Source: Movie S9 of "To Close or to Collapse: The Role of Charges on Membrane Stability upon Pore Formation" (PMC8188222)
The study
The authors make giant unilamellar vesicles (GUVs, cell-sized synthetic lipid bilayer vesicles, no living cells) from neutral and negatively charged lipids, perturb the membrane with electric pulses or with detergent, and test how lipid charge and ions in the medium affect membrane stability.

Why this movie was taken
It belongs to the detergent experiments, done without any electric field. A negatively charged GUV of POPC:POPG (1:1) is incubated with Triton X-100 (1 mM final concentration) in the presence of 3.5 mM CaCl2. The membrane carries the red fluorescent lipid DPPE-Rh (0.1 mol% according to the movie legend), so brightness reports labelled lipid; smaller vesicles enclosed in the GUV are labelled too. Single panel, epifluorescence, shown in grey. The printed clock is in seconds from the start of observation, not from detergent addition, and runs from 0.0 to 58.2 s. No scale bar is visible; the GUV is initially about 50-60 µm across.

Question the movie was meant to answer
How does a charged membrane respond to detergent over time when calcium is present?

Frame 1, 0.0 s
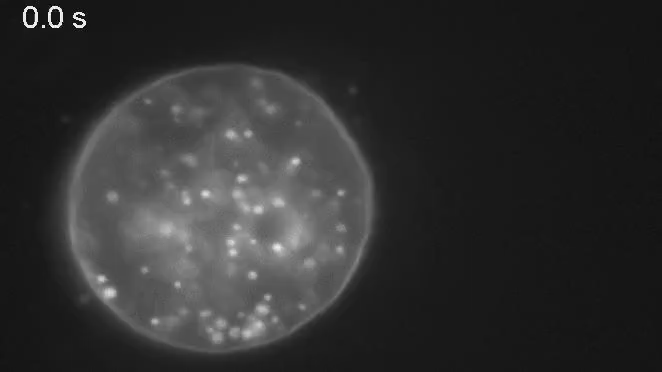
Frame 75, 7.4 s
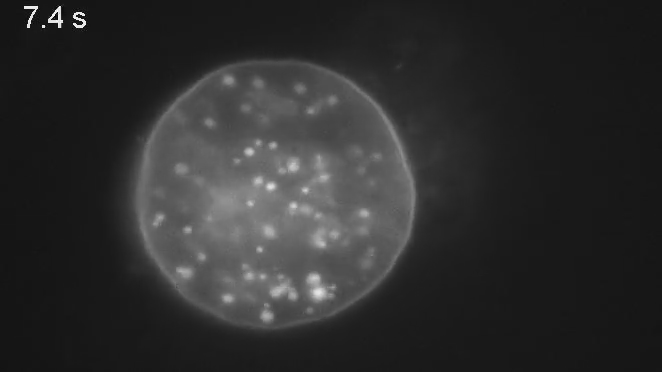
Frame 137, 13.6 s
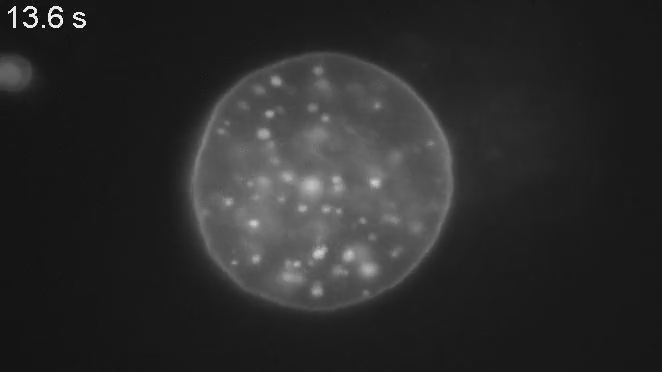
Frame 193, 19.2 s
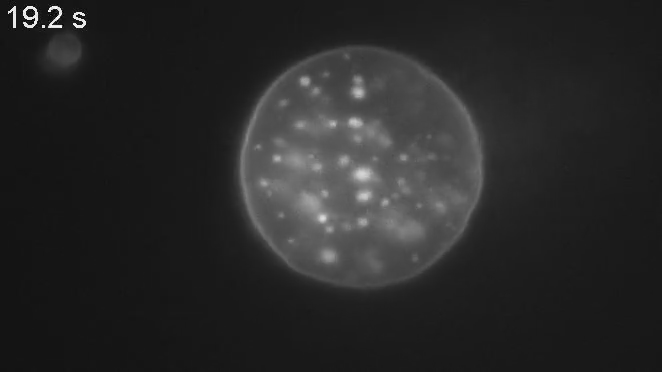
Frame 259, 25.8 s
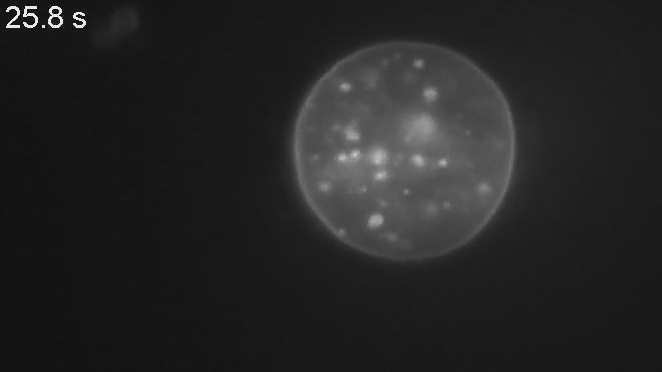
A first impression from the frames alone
Area loss stays near constant although a pore scaling with the vesicle predicts slowing. Seen: rough outline readings give a squared diameter that falls almost linearly with time, so the shrinkage of the diameter itself speeds up and is roughly twice as fast late as early. The label-poor patch keeps spanning about half the vesicle width when visible. Inference: if the rim length scales with the radius, simple rim-limited loss would make the diameter fall linearly, as would diffusion-limited detergent supply to a sphere. Loss from the whole surface would give an exponential decay. None of these gives constant area loss, so the earlier explanation (loss mainly at the pore rim) conflicts with the pore that the notes describe. Flux per unit rim may rise as Triton enriches the remaining bilayer, local detergent may still be rising, or the true rim length may not shrink with the vesicle. The late edges are blurred, so the in-focus part up to 33.2 s (frame 333) is the fair test.

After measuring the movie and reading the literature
One dissolving vesicle loses area nearly steadily
In the one vesicle filmed, a giant lipid bubble dissolving in detergent with a large open pore lost nearly the same surface area every second, so its diameter shrank faster as it got smaller; why is untested.

This rests on one vesicle, and the cause of its kinetics is untested. The vesicle is a charged membrane bag that calcium keeps from bursting while Triton X-100 dissolves it through one long-lived pore.

The observation holds for it. In 152 in-focus frames from 0 to 33.2 s, radius squared falls almost linearly: constant area loss fits with 0.50 px error, a linear diameter with 0.92 and an exponential with 1.57; a free exponent is 2.02 (1.76-2.21). Five of eight edge measures give 1.90-2.14; the two single axes (1.54, 2.64) and the half-intensity radius (1.6-1.7) do not. Rescaled synthetic vesicles return the law put in.

The proposed fair-test window is weaker than it looks. Before 14 s there is no acceleration, and two straight lines meeting across the refocus fit as well. Two later intervals decide: the rim is sharp near 46 and 55 s, with R 66.1 and 43.8 px. The area law predicted 67.6 and 38.6, a linear diameter 79.2 and 66.7. Area loss is therefore near constant, slowing at the end.

The pore patch shrinks from about 40-50 px to 26-31 px between 38 and 55 s, roughly with the vesicle, though its fraction of the sharp radius may rise late; masks are ragged and it cannot be measured before 14.8 s. A rim of fixed relative size shedding lipid at fixed flux per length is not supported: loss per unit radius rises from about 31 to 42 by 33 s.

The statement that no simple picture gives constant area loss is incomplete. The supplement's leak-out law, applied to a pore that is a fixed fraction k of R, gives d(R^2)/dt = -gamma*k^2/(3*pi*eta). This is my derivation. It needs an edge tension of 0.3-1.7 pN against 62 pN measured in calcium without detergent. Detergent lowers edge tension, but nobody here measured by how much. Rising detergent in bilayer or bath would explain the same curve.

No other opened movie shows this regime (0 of 3). S7 and S8 burst; the electroporated S4 shrinks 5%, decelerating, and stops.

The paper shows the shrinkage in Fig. 5E and describes the persistent pore, but plots no size curve. The nearest opened work, PMC9710609, has the leak-out law without area loss. Two likely older papers could not be read. What is left as new is a size curve for one vesicle on known physics.

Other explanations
1. Flux per unit rim rises as Triton enriches the bilayer or bath detergent climbs. For: loss per unit R rises from about 31 to 42 by 33 s and to about 60 late (my arithmetic). Label per area falls about 1.2%/s, but the authors name bleaching and the two cannot be separated. Detergent not measured. About 35%; can coexist with leak-out.

2. Rim length does not shrink with the vesicle. Against: patch radius falls in pixels from about 40-50 to 26-31 between 38 and 55 s. For: its fraction of the sharp radius may rise modestly, and before 14.8 s it is untested. About 12%.

3. Linear diameter with a rate change near 14-18 s (refocus step or detergent front). For: fits 0-33 s equally well. Against: misses the sharp radii at 46 and 55 s by 9 and 17 px; needs a second rate change. About 12%.

4. Simple rim-limited or diffusion-limited loss in constant conditions (linear R): misses the same radii by 13 and 23 px. About 4%.

5. Whole-surface first-order loss (exponential): misses by 20 and 34 px, though it fits 0-13.8 s best. About 3%.

6. Measurement artefact (dimming, focus): synthetic controls pass and 5 of 8 edge measures agree, 3 do not. About 7%.

Not exclusive, so percentages need not sum to 100.

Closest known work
Nearest opened: PMC8188222 (source), same vesicle, open pore and dissolution. Left as new: only the area-versus-time course of this one vesicle and the leak-out reading of it.

PMC9710609 (opened): leak-out law for pore closure at nearly fixed vesicle size, citing Brochard-Wyart 2000; same physics, no area loss.

PMC3705284 (opened): melittin 'phased shrinkage' and solubilization of giant liposomes; passages returned show no area-time law, and shrinkage goes with particles forming on the membrane.

PMC6382306 (opened): nanoparticles make GUVs shrink before destruction; no law in the passages returned.

PMC6733941, PMC12854627, PMC9208007 (search listing only): small-vesicle solubilization.

Leads from memory, not read: Nomura 2001 (liposomes opening and shrinking in Triton X-100) and Karatekin 2003 (transient pores, detergent edge tension). The ids I guessed were not in the open collection; either may hold shrinkage curves.

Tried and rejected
Integrated fluorescence as a focus-free lipid measure: falls roughly as (1-t/67.5 s)^2, label per area about 1.2%/s down; bleaching and lipid loss cannot be separated. An offset at the refocus does not rescue linear R (rms 0.896 vs 0.46). Gradient outlines are unreliable in the defocused 14-18 s and 34-44 s stretches and after about 55 s; these were not used in the fits. Pore masks at 35-37 s and 44 s were contaminated or incomplete. Pore fraction against the blurred outline looked flat; against the sharp radius it may rise late, so 'constant fraction' was weakened. Searches for a detergent shrinkage law gave no match.

